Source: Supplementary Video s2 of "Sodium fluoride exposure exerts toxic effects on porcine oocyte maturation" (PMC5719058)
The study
The authors mature pig oocytes in vitro, with or without sodium fluoride (NaF) in the medium, and test what NaF does to meiosis, mitochondria, DNA integrity and later embryo development.

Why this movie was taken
It follows the chromatin of a living NaF-treated oocyte during maturation; the companion Video s1 is the untreated control. The dose for such experiments was 100 µg/ml. Oocytes were injected at the germinal vesicle stage with cRNA for H2B–mCherry, a histone fusion that labels chromatin (red). It is a single view of one oocyte: the first frame overlays red on a transmitted-light image, while the last shows only red on black. The methods state one image every 15 min for 24 h at 38.5 °C; the legend gives 40 h as the end of culture. No clock or scale bar is visible in the two frames checked, and the file has about 30 distinct images among 75 frames, so exact timing is unsure.

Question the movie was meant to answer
How do the arrangement and position of the chromatin change over time in an oocyte maturing in NaF, and what meiotic stage does it reach?

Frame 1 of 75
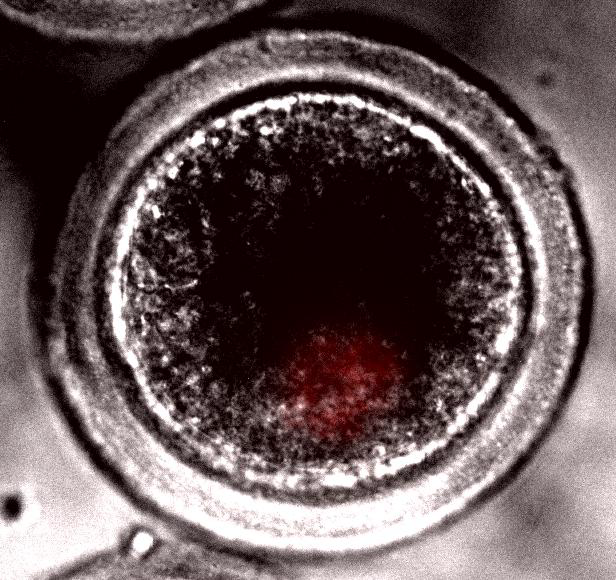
This pig oocyte is still held in meiotic prophase I, with its germinal vesicle, the large oocyte nucleus, apparently intact. H2B-mCherry fills a broad, rounded, off-centre region about a quarter of the cell's width, which fits a whole nucleus rather than condensed chromosomes on a spindle. The haze probably combines histone bound to chromatin with unincorporated histone in the nucleoplasm, blurred by light scatter, so the chromatin's finer arrangement and the nucleolus cannot be made out. Around the nucleus lies cytoplasm that pig oocytes pack with lipid droplets, which makes its centre opaque. The cumulus cells are gone, leaving the thick glycoprotein coat, the zona pellucida, separated from the oocyte by a narrow perivitelline space with no polar body visible.

In normal maturation, rising CDK1-cyclin B activity breaks down the nuclear envelope and condenses the chromosomes. Microtubules then build a spindle, actin helps bring or hold it at the cortex, and homologous chromosomes separate as one set leaves in a small polar body. The oocyte then arrests at metaphase II until fertilisation. The experiment asks how far this sequence runs in NaF. The nucleus already lies toward one side, which could shorten the chromosomes' route to the cortex, but no effect of NaF can be judged yet.

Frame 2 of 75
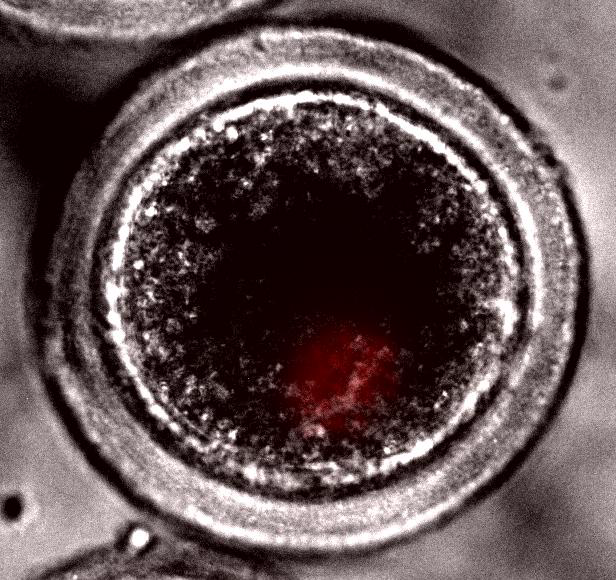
The oocyte remains in prophase I arrest with its germinal vesicle apparently intact. H2B-mCherry still fills a rounded region of about the same size and in the same off-centre place, and it has neither spread into the cytoplasm nor gathered into compact chromosomes. If the nuclear envelope had broken down, unbound nuclear histone should disperse and leave a smaller condensed chromatin mass, so this stable domain suggests the barrier still holds and CDK1 activity is probably still low.

The lipid-rich cytoplasm shows a different pattern of granules, and the cell margin looks slightly different. Organelle movement could contribute, but a small change of focus or cell tilt explains this equally well. No polar body has appeared. Pig oocytes typically need many hours of culture before germinal vesicle breakdown, so this lack of progress early in the movie is no evidence of a block by NaF.

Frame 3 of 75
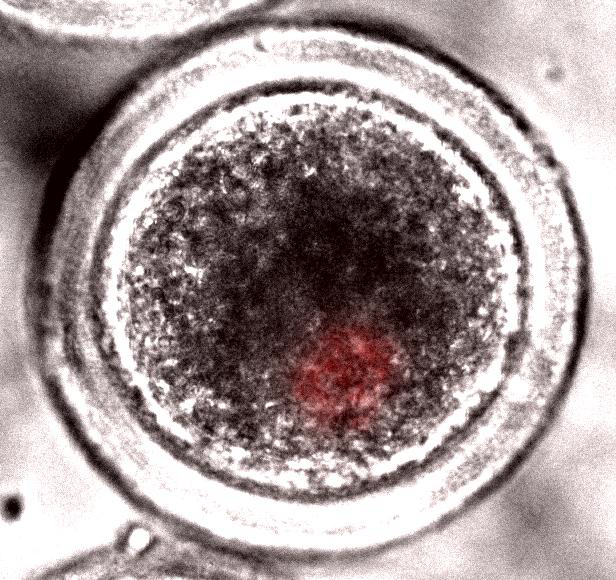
The oocyte still appears to be in prophase I arrest, with its germinal vesicle holding together. H2B-mCherry occupies a rounded domain of nearly the same size and off-centre place, with no spread into the cytoplasm and no collapse into a compact chromosome mass. The domain looks stronger, patchier and slightly better outlined, but the transmitted light is also brighter across the whole field and cytoplasmic granules overlie the nucleus, so this does not show histone loading or the start of chromatin condensation.

In other mammalian oocytes, high cAMP and PKA keep CDK1 inhibited through Wee1/Myt1 kinases until maturation begins. The persistent nuclear domain is compatible with that brake still acting here, though the movie does not report kinase activity. Granules are now visible through much of the cell centre, so its earlier near-black appearance owed partly to exposure, not lipid alone. No polar body is visible, and an effect of NaF still cannot be judged.

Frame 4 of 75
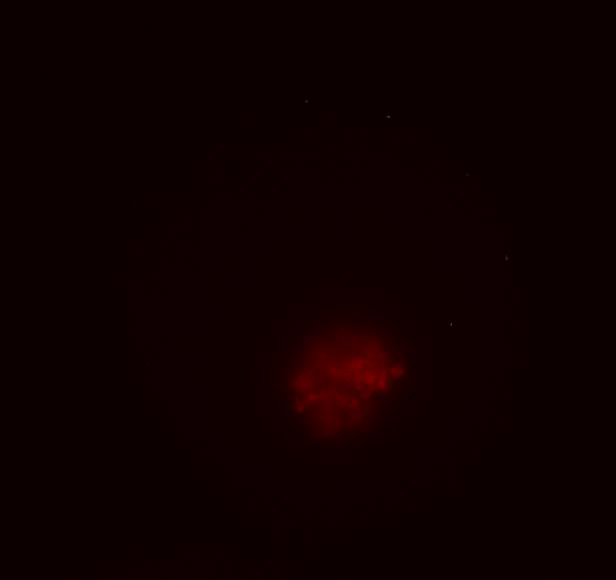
The oocyte's chromatin now resolves as uneven clumps and short strands, which suggests that prophase chromatin is condensing toward separate chromosomes, although meiosis has not visibly gone beyond the nuclear stage. H2B-mCherry forms brighter patches within the same rounded, off-centre domain, and one compact clump sits at its edge. The transmitted-light image is now absent, so granules no longer mask this texture, and some of it may have been there already.

Fainter signal between the clumps could be out-of-focus chromatin or unincorporated histone. If it is the latter, its confinement favours an intact envelope, but early breakdown with chromosomes still scattered cannot be excluded. In pig oocytes, chromatin passes through clumped and stranded germinal vesicle stages before diakinesis, and rising CDK1 activity would drive condensin loading and envelope disassembly. No metaphase plate has formed. The cell surface is no longer visible, so polar body status and any NaF effect remain unknown.

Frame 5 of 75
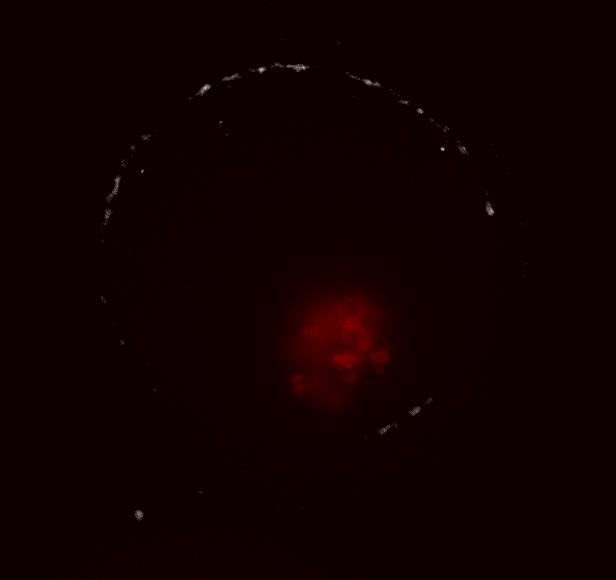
The oocyte's chromatin seems to be gathering into fewer, more distinct masses, consistent with continued condensation in late prophase I, before any metaphase plate. The near-continuous band of H2B-mCherry that crossed the nucleus has given way to a brighter central clump, a curved strand beside it and two compact clumps at the rim, with darker gaps between them. Condensin-driven compaction under rising CDK1 activity would probably produce this, but a different focal plane or a slight turn of the nucleus could also rearrange the clumps.

Fainter signal still fills a rounded area of similar size, so the germinal vesicle may remain intact; out-of-focus chromatin could also contribute, leaving early envelope breakdown possible. The nuclear domain has shifted, but bright fragments of the oocyte's margin or zona have shifted about as far in the same direction, so this is whole-cell drift rather than migration toward the cortex. An effect of NaF still cannot be judged.

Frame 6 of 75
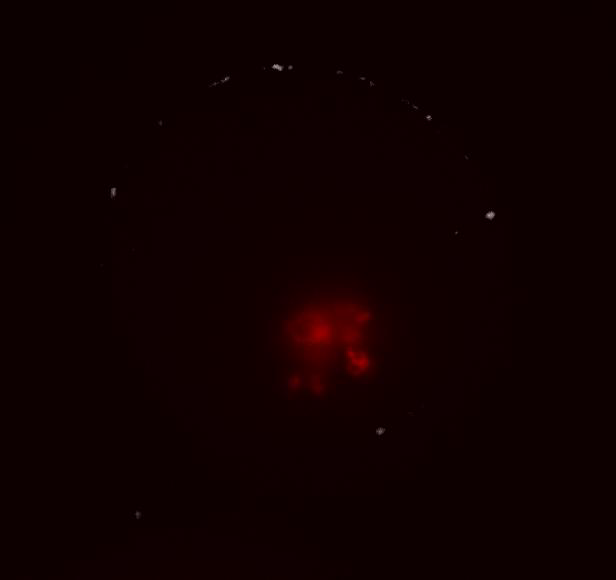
The oocyte's chromatin is drawing into a smaller group of separate masses, and the germinal vesicle may now be breaking down. The H2B-mCherry haze that filled a rounded nucleus has faded between the clumps, especially on the side nearest the cortex. It leaves two broad masses, one compact bright clump and two small ones across a narrower area. The surviving bright points on the oocyte's margin or zona barely move, so drift of the whole cell does not explain the inward shift of the chromatin's outer edge.

Envelope breakdown would let unbound histone dilute into the large cytoplasm, while condensin compacts the chromosomes and microtubules or actin probably gather them. However, a rise in cytoplasmic signal cannot be measured here, and a turned nucleus or another focal plane could also remove haze and rearrange clumps. The clumps are not aligned as a metaphase plate, so this is at most late diakinesis to early prometaphase I. The oocyte is still progressing in NaF, though whether at normal pace is unknown.

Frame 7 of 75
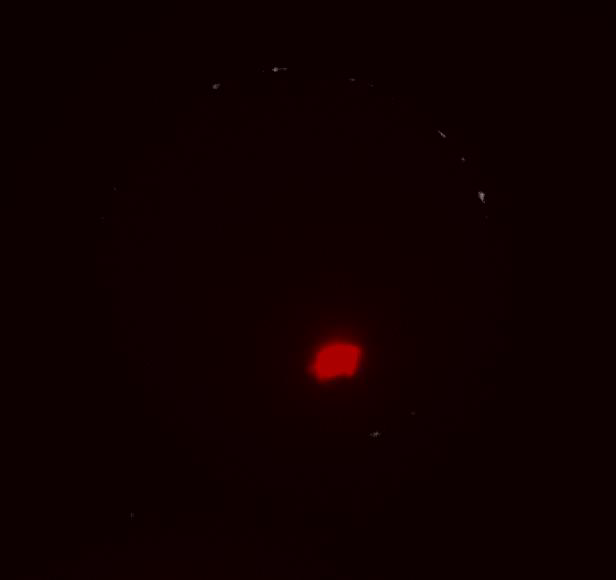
The oocyte has now drawn its scattered chromatin into one compact mass, making germinal vesicle breakdown very likely. The separate H2B-mCherry clumps and the haze between them are gone, replaced by a single block about two-thirds as wide as the previous group and about half its area. A changed focal plane or turned nucleus, still possible in the last interval, would not easily merge all the clumps and clear the haze. The much stronger signal fits the same labelled histone packed into less volume, though saturation hides individual chromosomes.

In pig oocytes, microtubules assemble around condensed chromatin after envelope breakdown, and they probably pull the bivalents together here; actin may help. The block is thick and irregular, so early prometaphase I fits better than an aligned metaphase I plate, although a tilted plate or abnormal clumping cannot be excluded. It lies within the old nuclear territory, toward its cortical side but still clear of the cortex. At this NaF exposure, the oocyte has therefore apparently resumed meiosis, but whether a working spindle forms remains unknown.

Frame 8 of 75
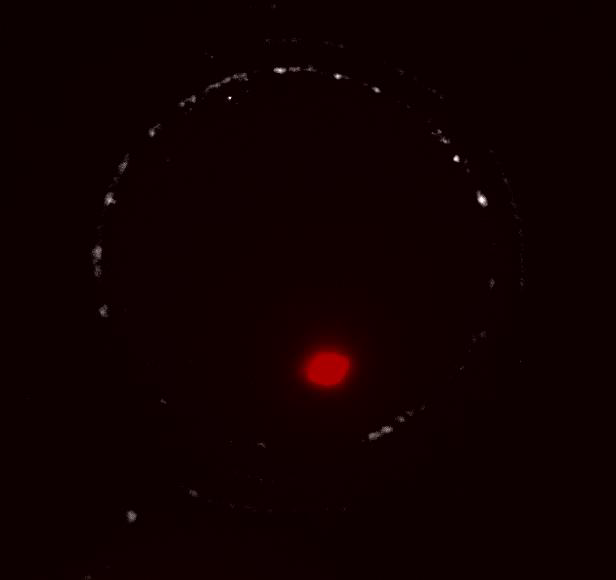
The oocyte keeps its chromosomes gathered in a single mass, which supports prometaphase I and makes a passing change of focus a less likely explanation for the earlier compaction. The H2B-mCherry block has lost its angular corners and notched side and become a smooth oval of only slightly smaller area. Microtubules may be drawing outlying bivalents inward, but the softer edge means slight defocus or rotation could also round it off. An oval could equally be a metaphase I plate seen face-on or tilted, or an abnormal clump, because saturation hides individual chromosomes.

The mass has moved by a small fraction of its width while the bright points on the oocyte's margin barely shift. It moves largely alongside the cortex and remains clear of it, so this may be cytoplasmic jostling or early spindle repositioning rather than directed migration. No second chromatin group is visible, so there is no sign of homolog separation.

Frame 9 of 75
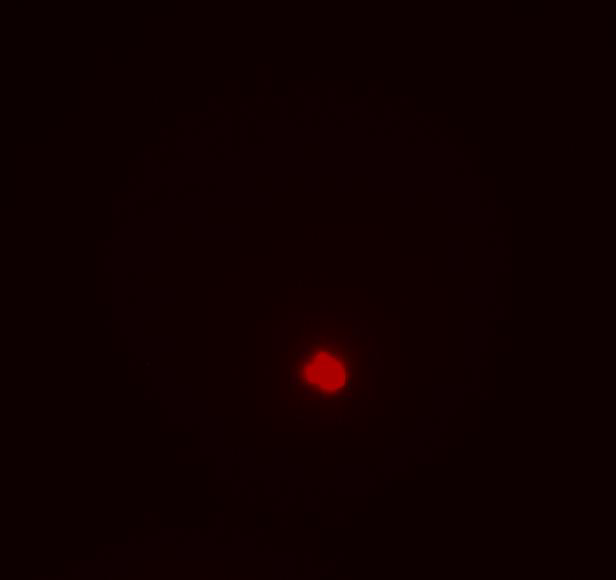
The oocyte still holds its chromosomes in one condensed group, but the group is turning or being reshaped, as expected of bivalents jostled by microtubules in prometaphase I. The H2B-mCherry mass has changed from a smooth oval to a lobed block of similar area, with a blunt bump on one side and a shallow notch beside it. The smoothing I linked to inward-drawn bivalents has therefore reversed, so it was probably at least partly a matter of focus or viewing angle. The lobes could be bivalents projecting from an unaligned group, a tilted plate, or irregular clumping.

A very faint glow fills the oocyte, but it was already just as strong while the chromatin still filled the nucleus, so it is no evidence that histone dispersed after envelope breakdown. It is more likely free H2B-mCherry already in the cytoplasm, autofluorescence or scatter, and histone from the small nucleus would probably be diluted too far to add visibly to it. The mass has barely moved and has not split, so there is no evidence of directed migration or anaphase I. With the bright marginal points gone, small movements relative to the cortex can no longer be judged.

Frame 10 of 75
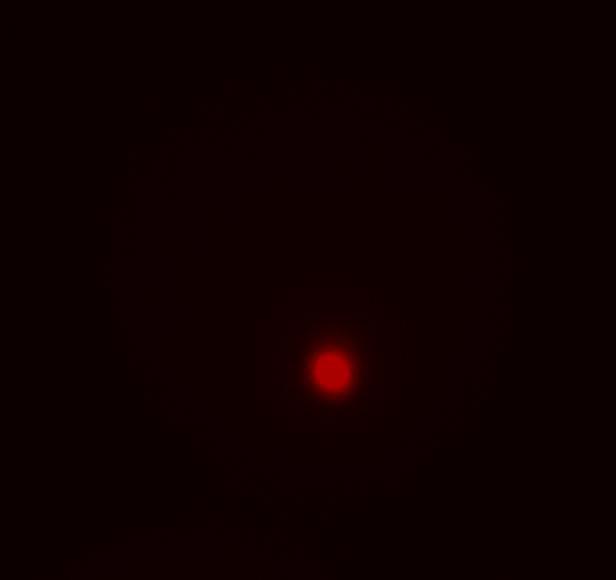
The oocyte still keeps its chromosomes in one condensed group, with no visible advance beyond the prometaphase I-like state. The H2B-mCherry mass has lost its lobes and become nearly round, but its bright area is similar and its halo is broader and softer on all sides. That pattern fits chromosomes lying a little above or below the focal plane, so the rounding is weak evidence for bivalents drawing together. The outline has now gone from oval to lobed to round, so my reading of turning or reshaping in the last note was too strong.

Microtubules may still be moving bivalents within the group, but a working spindle cannot be inferred, and a metaphase I plate seen face-on could also look round. The mass has shifted by only a small fraction of its width and remains well inside the faint cytoplasmic glow, so neither cortical migration nor homolog separation is evident. This short pause does not show an NaF arrest, because pig oocytes normally spend hours in meiosis I.

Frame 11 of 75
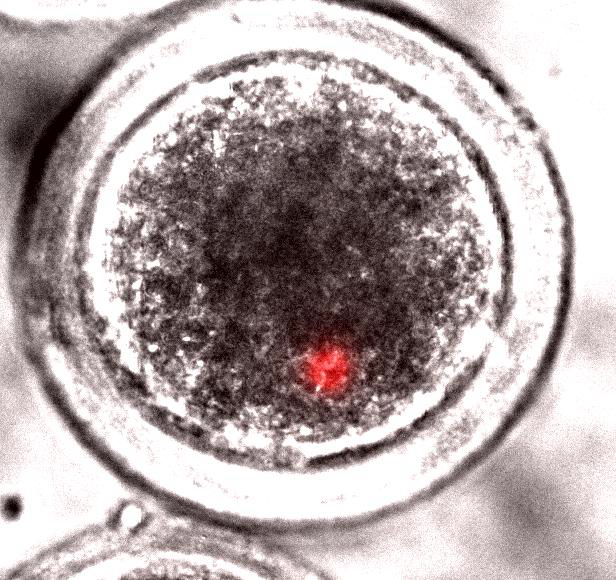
The oocyte still holds its chromosomes in one condensed group and remains in a prometaphase I-like state, with no visible homolog separation. The H2B-mCherry mass is similar in size and has barely moved. Its new mottling lies under overlaid cytoplasmic granules, so it does not resolve individual bivalents.

With transmitted light back, the chromosomes can be placed within the cell: they lie a little over halfway from its centre to the cortex, with roughly one mass-width of granular cytoplasm between them and the nearest surface. This off-centre position was largely inherited from the germinal vesicle, so it is not evidence of actin-driven spindle migration. No polar body is evident in the perivitelline space, as expected before anaphase I, though one above or below this plane could be missed.

The cell margin remains rounded and the cytoplasm shows no obvious fragmentation, so the oocyte looks intact in NaF. Spindle function and any delay still cannot be judged.

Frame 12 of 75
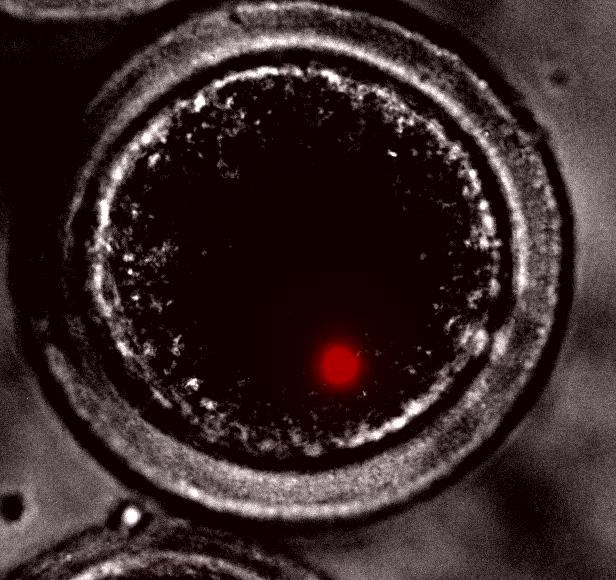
The oocyte still holds its chromosomes in one unseparated group, and they have shifted slightly within the cytoplasm without getting closer to the surface. The H2B-mCherry mass has moved by about a quarter of its width while the oocyte margin and zona stay in place, so this is not whole-cell drift. Because it slides roughly parallel to the nearest cortex and keeps its distance from it, cytoplasmic jostling or a slight turn of the oocyte explains it better than directed spindle migration. In other mammalian oocytes, such migration depends on actin and would bring the chromosomes outward.

The mottling has gone along with the overlying granules, leaving a smooth disc of similar size, which supports reading that texture as overlay rather than bivalents. Saturation and a changed focus still hide whether the chromosomes are aligned, so prometaphase I and a metaphase I plate seen face-on both remain possible. The perivitelline space shows no polar body, consistent with anaphase I not having occurred, but an NaF arrest cannot be concluded yet.

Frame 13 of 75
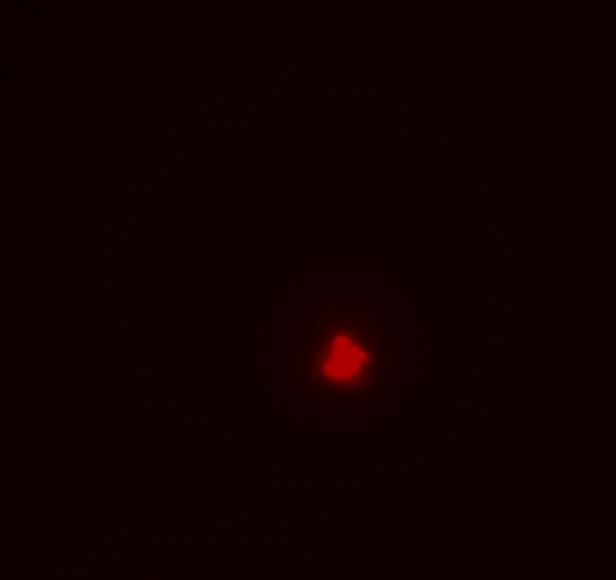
The oocyte still holds its chromosomes in one unseparated but unevenly packed group, which fits prometaphase I better than a well-aligned metaphase I plate. The H2B-mCherry mass now has three blunt lobes with shallow notches between them, a crisper edge and a slightly smaller bright area. This resembles the lobed state seen earlier, so the smooth disc in between was probably mainly the same group out of focus, which weakens my reading of it as a face-on plate.

The lobes are probably bivalents projecting from the group. Microtubules may be shifting them before stable attachment, but a tilted or ragged plate, or chromosomes stuck together around a faulty spindle, would look similar. The mass has moved only a small fraction of its width, slightly inward, and remains well inside the faint cytoplasmic glow, so neither cortical migration nor anaphase I is evident. Whether this is an NaF-induced delay or ordinary time spent in meiosis I remains unknown.

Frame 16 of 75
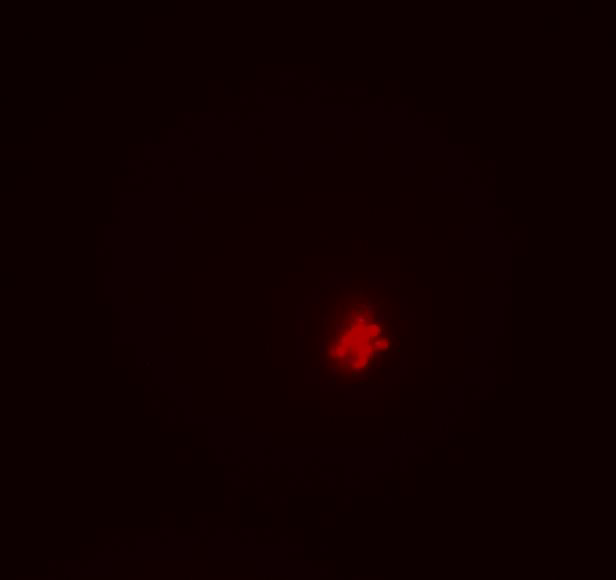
The oocyte's chromosomes are being actively rearranged but do not hold an aligned plate, which strengthens the reading of prometaphase I. The H2B-mCherry mass first drew out into a thick bar with one clump protruding from its side, as a plate with an uncongressed bivalent might look. It then opened into an irregular cluster with several short arms and a small, nearly detached body on the opposite side. These projections are probably single bivalents or small groups, so wholesale fusion into one clump now looks less likely.

Microtubules probably drive this by pulling on kinetochores and arms while attachments are made and corrected; an unstable spindle in NaF could look similar. A bar-shaped plate turning out of edge-on view could also explain part of the change. The group has moved about half its width, mostly sideways and slightly inward, so it is not migrating to the cortex. Without two separating sets, anaphase I is not evident.

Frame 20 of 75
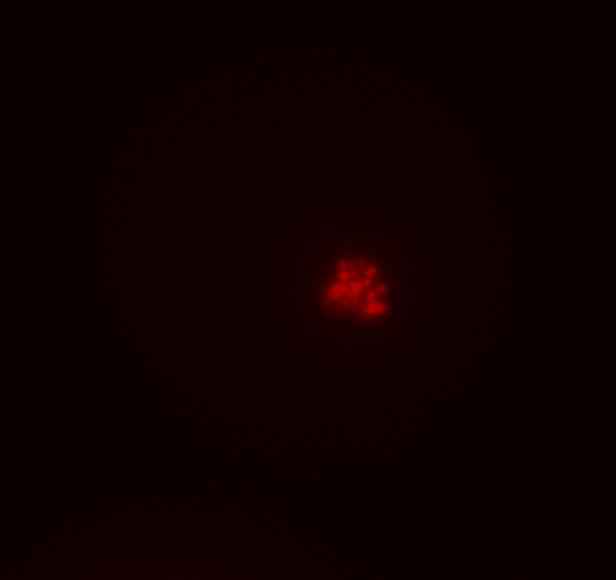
The oocyte's chromosomes are loosening into a wider, open group, so they remain unaligned and prometaphase I-like rather than settling on a stable metaphase I plate. The compact H2B-mCherry cluster has progressively resolved into a dozen or so small bodies with dark gaps between them, strongest in its outer parts, while one side stays clumped. Pigs have 19 bivalents, so many bodies are probably single bivalents, which now makes wholesale fusion unlikely. In mouse oocytes, bivalents normally spread over the spindle surface into a belt during prometaphase (PMC12457643), so this loosening may be ordinary. Failing attachments on a weak spindle, or a plate turning face-on, could look similar.

The group has also moved within the cell by about half its width, partly sideways and partly inward; the rest of its apparent travel is drift of the whole oocyte. The inward part is opposite to the usual actin-dependent migration toward the cortex, though cytoplasmic flow or a turn of the oocyte could produce it. No two separating sets are visible, so anaphase I is not evident.

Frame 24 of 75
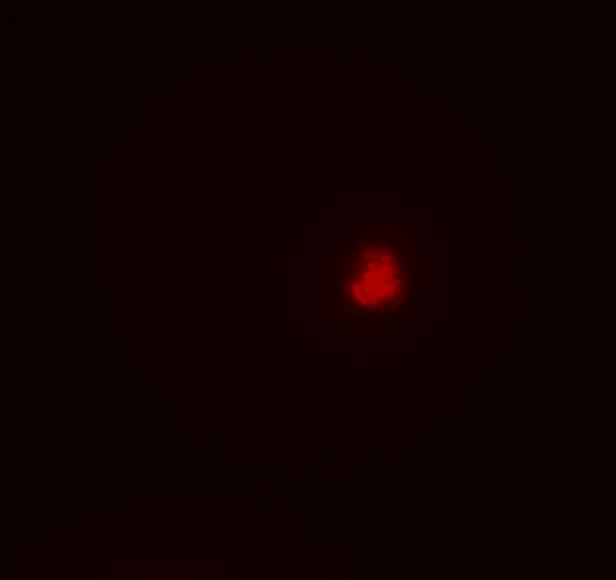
The oocyte has gathered its loosened chromosomes back into a denser group, so the scattering was reversible and a lasting failure of attachments now looks less likely. The separate H2B-mCherry bodies first regrouped into two uneven masses with a narrow dark gap between them. That gap then filled within the same group, so it was not anaphase I. The group's outline is only about a tenth smaller, but more of the chromatin is now packed into one dense, merged part, with a looser fringe where small bodies, probably bivalents, still show.

Microtubules may be drawing bivalents together as attachments form and are corrected, although a face-on plate tilting toward edge-on would also look brighter. No clean bar has formed, so prometaphase I remains the better reading.

The group has also moved by about a third of its width while the cytoplasmic glow stays put. Most of that is sideways around the cell and only part is outward, so it does not retrace the earlier inward path. This looks more like wandering than directed migration, and the group remains clear of the cortex.

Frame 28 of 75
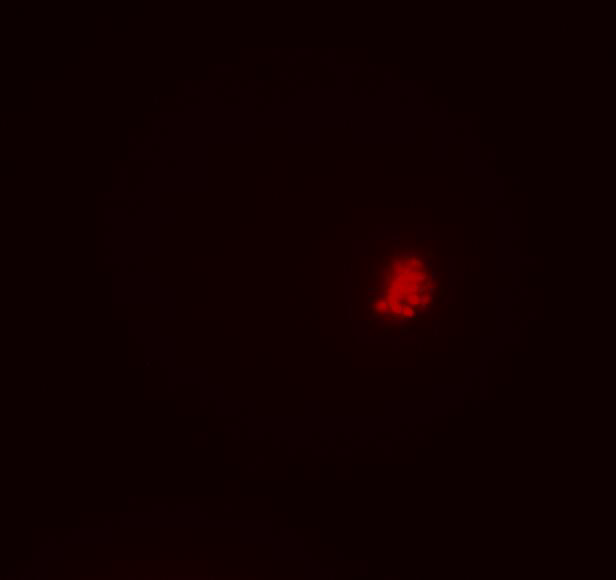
The oocyte's chromosomes are moving outward as one unseparated group and remain unaligned, so the state is still prometaphase I-like. The H2B-mCherry group shifts step by step by about half its width, while the cytoplasmic glow barely moves. This time the movement is nearly all toward the nearest cortex, so "wandering" now looks less adequate, and directed repositioning, perhaps actin-driven, becomes more plausible. The group now lies about three-fifths of the way from cell centre to cortex. That is about as far out as when it was compact, but in a different sector of the cell, so it has not returned to its old place. Cytoplasmic flow or a turn of the oocyte remains possible.

Small bodies, probably single bivalents or small clusters, project from opposite sides of the group, merge with it and project again, while its core stays dense. Such back-and-forth suggests microtubules are still pulling on bivalents whose attachments are not settled, though focus changes could add to it. No clean plate and no two separating sets are visible, so neither stable metaphase I nor anaphase I is evident.

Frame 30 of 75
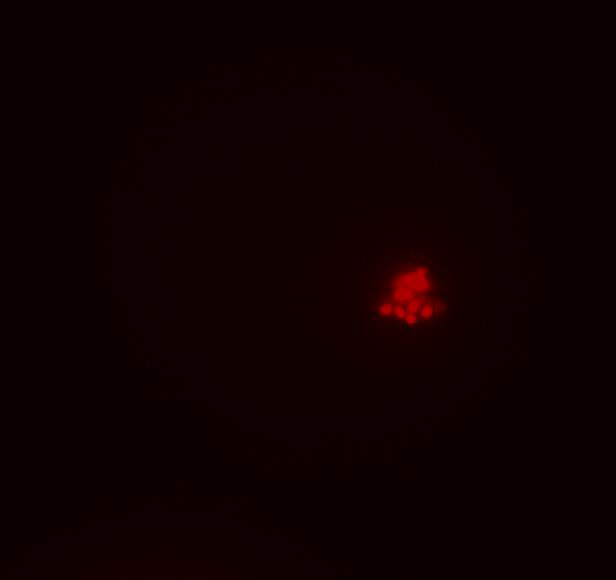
The oocyte's bivalents remain unaligned in one prometaphase I-like group, with those at one end loosening from a dense cluster at the other. Six or so oval H2B-mCherry bodies, probably single bivalents, now form a slightly wider fan, one of them faint and likely out of focus, while the rest stay merged in a narrower mass. Sharper focus explains part of this separation, since several of these bodies were already discernible.

The bodies largely keep their relative places as the fan spreads, so the back-and-forth pulling I inferred earlier may be slower, or more a matter of focus, than I suggested. Microtubules may be holding these bivalents off a shared plate because their attachments are not balanced; a tilted, loose plate could look similar. The narrow gap separates unequal, unlike parts, so it is not anaphase I.

The group continues outward by about a sixth of its width, somewhat more slowly than before, and now lies about two-thirds of the way from cell centre to cortex. This fits continued repositioning toward the cortex but does not show what drives it, and a clear band of cytoplasm still separates the chromosomes from the surface.

